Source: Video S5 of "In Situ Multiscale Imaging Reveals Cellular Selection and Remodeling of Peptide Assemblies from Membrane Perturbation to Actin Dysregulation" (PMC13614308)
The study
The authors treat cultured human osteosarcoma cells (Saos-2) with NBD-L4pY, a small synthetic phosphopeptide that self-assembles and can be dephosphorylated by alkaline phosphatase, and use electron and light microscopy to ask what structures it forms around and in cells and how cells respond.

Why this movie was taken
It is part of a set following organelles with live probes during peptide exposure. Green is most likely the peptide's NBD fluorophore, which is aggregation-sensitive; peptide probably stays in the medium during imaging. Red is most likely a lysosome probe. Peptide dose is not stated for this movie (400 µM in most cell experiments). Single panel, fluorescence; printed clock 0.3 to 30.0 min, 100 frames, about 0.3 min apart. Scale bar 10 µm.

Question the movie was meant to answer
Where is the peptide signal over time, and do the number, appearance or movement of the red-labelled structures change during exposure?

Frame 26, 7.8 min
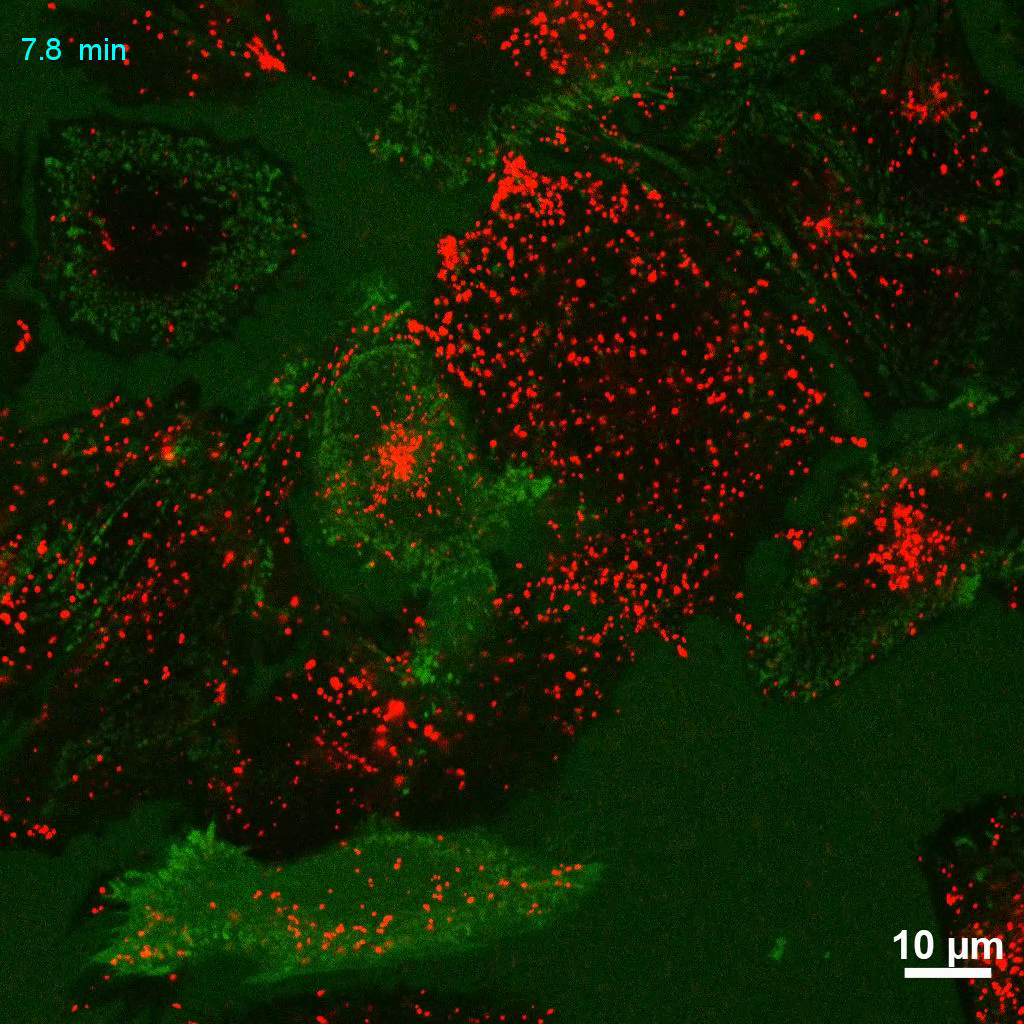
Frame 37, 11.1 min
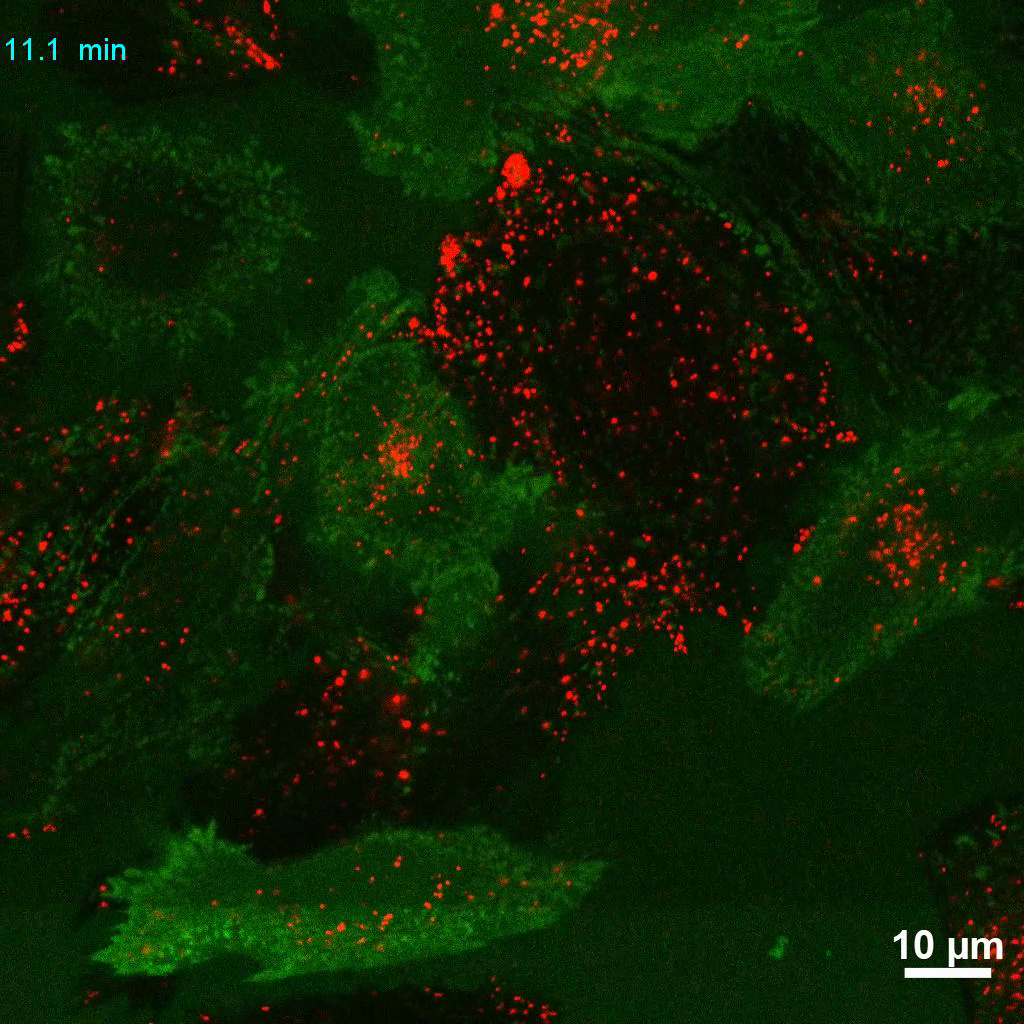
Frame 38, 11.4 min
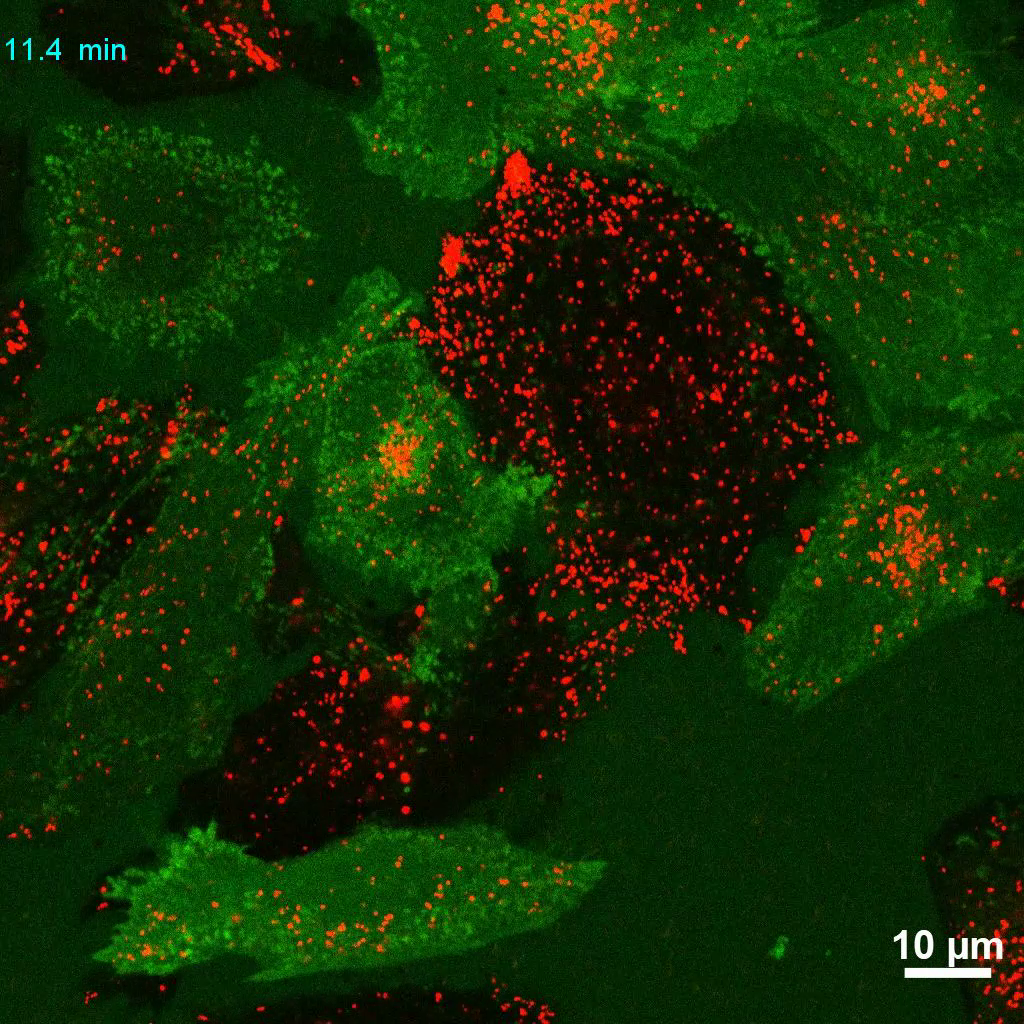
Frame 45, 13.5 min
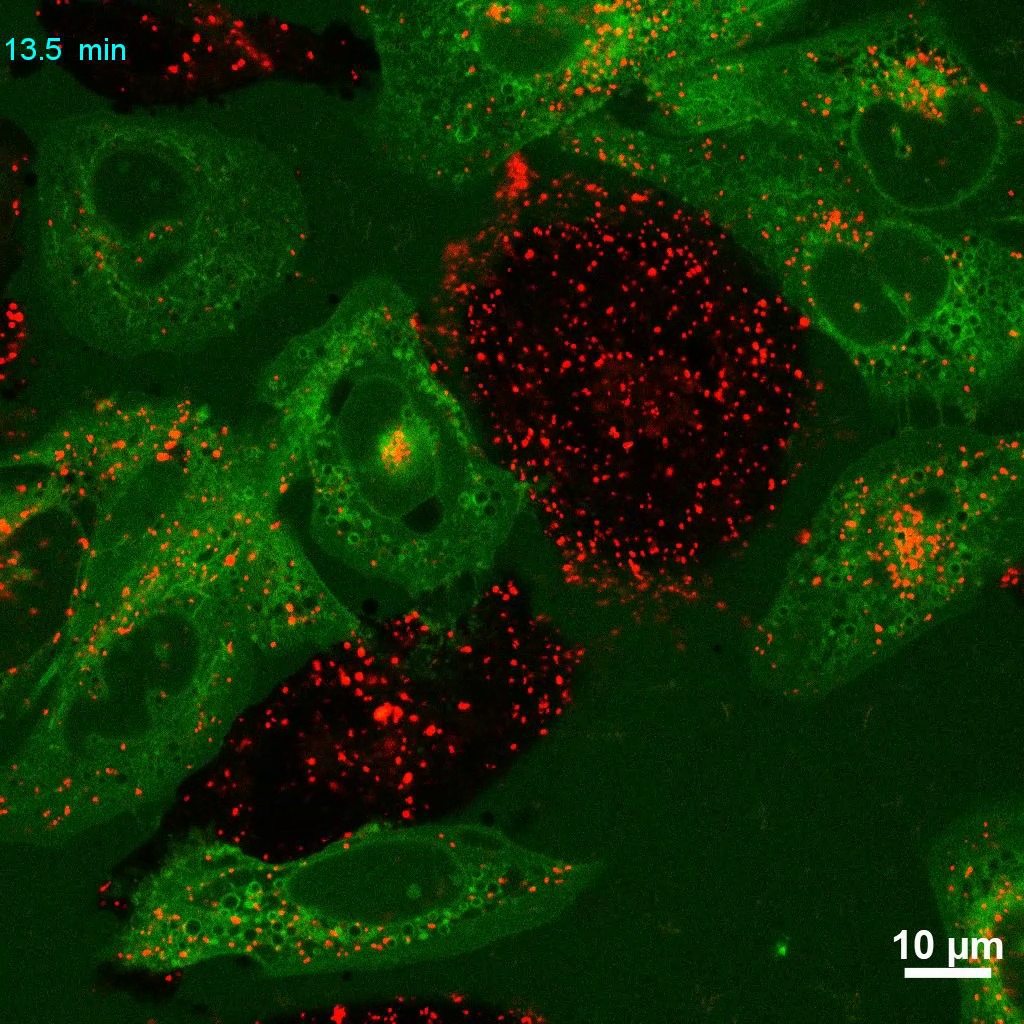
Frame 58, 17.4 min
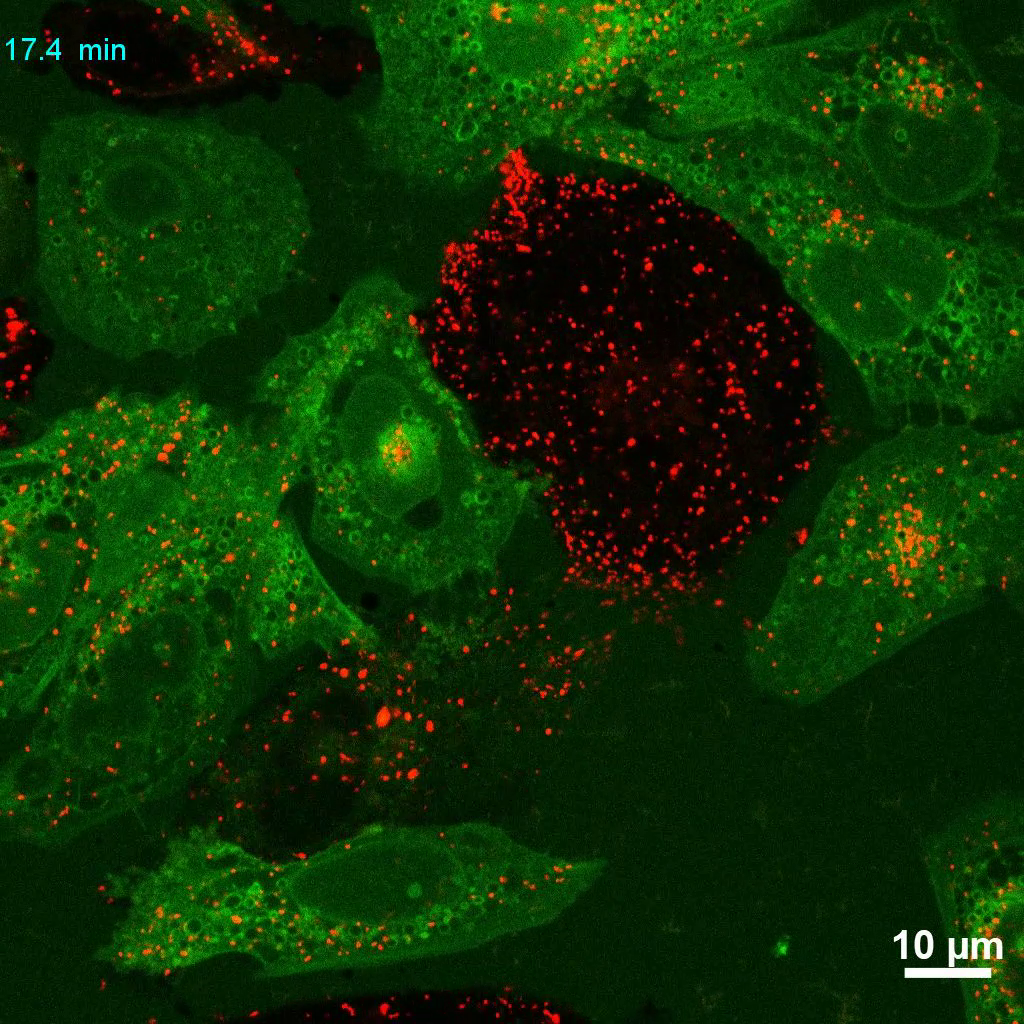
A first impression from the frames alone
Lysosome movement stops cell by cell as peptide fills the cell. Seen: the share of puncta staying in place over 0.9 min rises from about one fifth to three quarters in the spindle-shaped cell by 7.5 min, from one quarter to three quarters in the cell above it at about 17-18.3 min, and from one half to 0.8 in the large cell at 26.4-29.1 min. Unfilled neighbours in the same plane kept rearranging. In the cell above the spindle cell, movement persisted during the faint early leak, so the stall follows substantial entry. Inference: ATP loss, ion or calcium entry, cytoskeletal damage, or a stiffened peptide-loaded cytoplasm could each cause it.

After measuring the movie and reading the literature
Lysosomes freeze cell by cell as peptide enters
In one movie, lysosomes nearly stopped moving in all seven bone-cancer cells that fully filled with a self-assembling peptide, each at its own time, while less-filled neighbours kept moving though more slowly; the paper already reports the loss of movement, and why it stops was not tested.

What cannot be tested here comes first: there is no untreated illuminated control, no calcium, energy or leak reporter, and only one lysosome movie. The cause of the stall is therefore inference.

What is seen is solid. Lysosomes normally shuffle along microtubules. I measured the chance-corrected share of bright puncta still in place after 0.9 min. In 7 of 7 cells that filled with peptide it rose from 0.15-0.22 to at least 0.86. The spindle cell reached 0.86 by frames 19-24; the cell above went from 0.49 to 0.88 around frame 60. The large cell, only partly filled, slowed gradually to 0.84. Cells under the same light differed in the same frames: 0.90 against 0.27 at frames 20-25. A further cell at the lower edge stayed at 0.11-0.29 until frame 80, then reached 0.74 as its green rose. Dimming and noise do not reproduce the effect, and residual motion in four filled cells was only 33-53 nm in 1.5 min.

Several measurements speak against the fuller story. Refocusing near frames 38 and 59 shifts baselines; at the second, the unfilled large cell also rose from 0.41 to 0.61, so part of the step in the cell above is shared. Puncta in the darkest surroundings slowed too, from 0.18 to 0.49. Across nine cells the correlation with green is weak. The order of entry and arrest is not fixed: cells parted from the mobile reference at 11% to 91% of their final green. Neither 'after substantial entry' nor 'at the first leak' holds generally.

The likeliest cause is a breached membrane followed by combined loss of microtubule transport, ion balance and energy. In the microtubule movie 3 of 3 filled cells froze, and a related peptide on the same cell line brings calcium entry, ATP loss and microtubule collapse. A gelled, peptide-loaded cytoplasm remains possible.

The source paper already states that lysosomes became less motile in this video and ties it to immobile microtubules; Supplementary Figure S8C shows this very field. Figures S7, S11 and S12 and the supplementary methods add no motility data. Lysosome arrest after permeabilization, with calcium and microtubule collapse, is also known from electric-pulse work. What is left is timing per cell and the neighbour comparison: a useful quantification, not a new phenomenon. Faster imaging with an impermeant dye and a calcium reporter, beside untreated cells, would decide the order.

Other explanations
1. Peptide gels the cytoplasm or blocks tracks without need for ion/ATP loss: about 0.15. For: residual motion only 33-53 nm in 1.5 min; cell above stalls only near 82% fill. Against: middle cell separates at 11% fill. Not separable here.
2. Light damage as main cause: about 0.07. For: slow rise in unfilled cells; no untreated control. Against: equal light, 0.90 vs 0.27 in the same frames; bottom cell still 0.25 at f68-80.
3. Bleaching, focus or bleed-through artefact as main cause: about 0.03. Against: degradation test. Focus does contribute at f30-40 and about f59.
4. Motor/adaptor inhibition with intact microtubules: about 0.05. Against, indirectly: S7.

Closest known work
Nearest: PMC13614308 (source, opened): same movie and same loss of motility; left as new are only numbers, per-cell timing and the same-frame neighbour control.
PMC6316806 (opened, passages): in CHO cells permeabilized by electric pulses directed lysosome motion falls, with Ca2+ entry and microtubule collapse; differs in trigger and in having no asynchronous filling.
PMC13067268 (opened, passages): related ALP-triggered peptide on Saos-2: membrane breach, calcium, ATP fall, microtubule collapse; no lysosome motility in the passages returned.
PMC6294780 (opened, passages): pyroptosis; LysoTracker fades 6-9 min before rupture; staining, not motion.

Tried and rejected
Own earlier claim that the stall generally starts at the first 20% of green rise: dropped, since a test on 7 cells with the large cell as reference gave 11-91%. First reader's 'follows substantial entry': holds for the cell above (82%), not for middle, right or spindle. Bleaching/dim puncta: rejected. Drift of about 9 px vertical, 4 px horizontal: corrected. Light effect as sole cause: rejected by same-frame neighbours, kept for the slow baseline rise. Top dark cell as clean control: rejected (filled strip); bottom-edge cell used instead. Nine literature searches; four nearest papers opened including the source, nothing closer found.

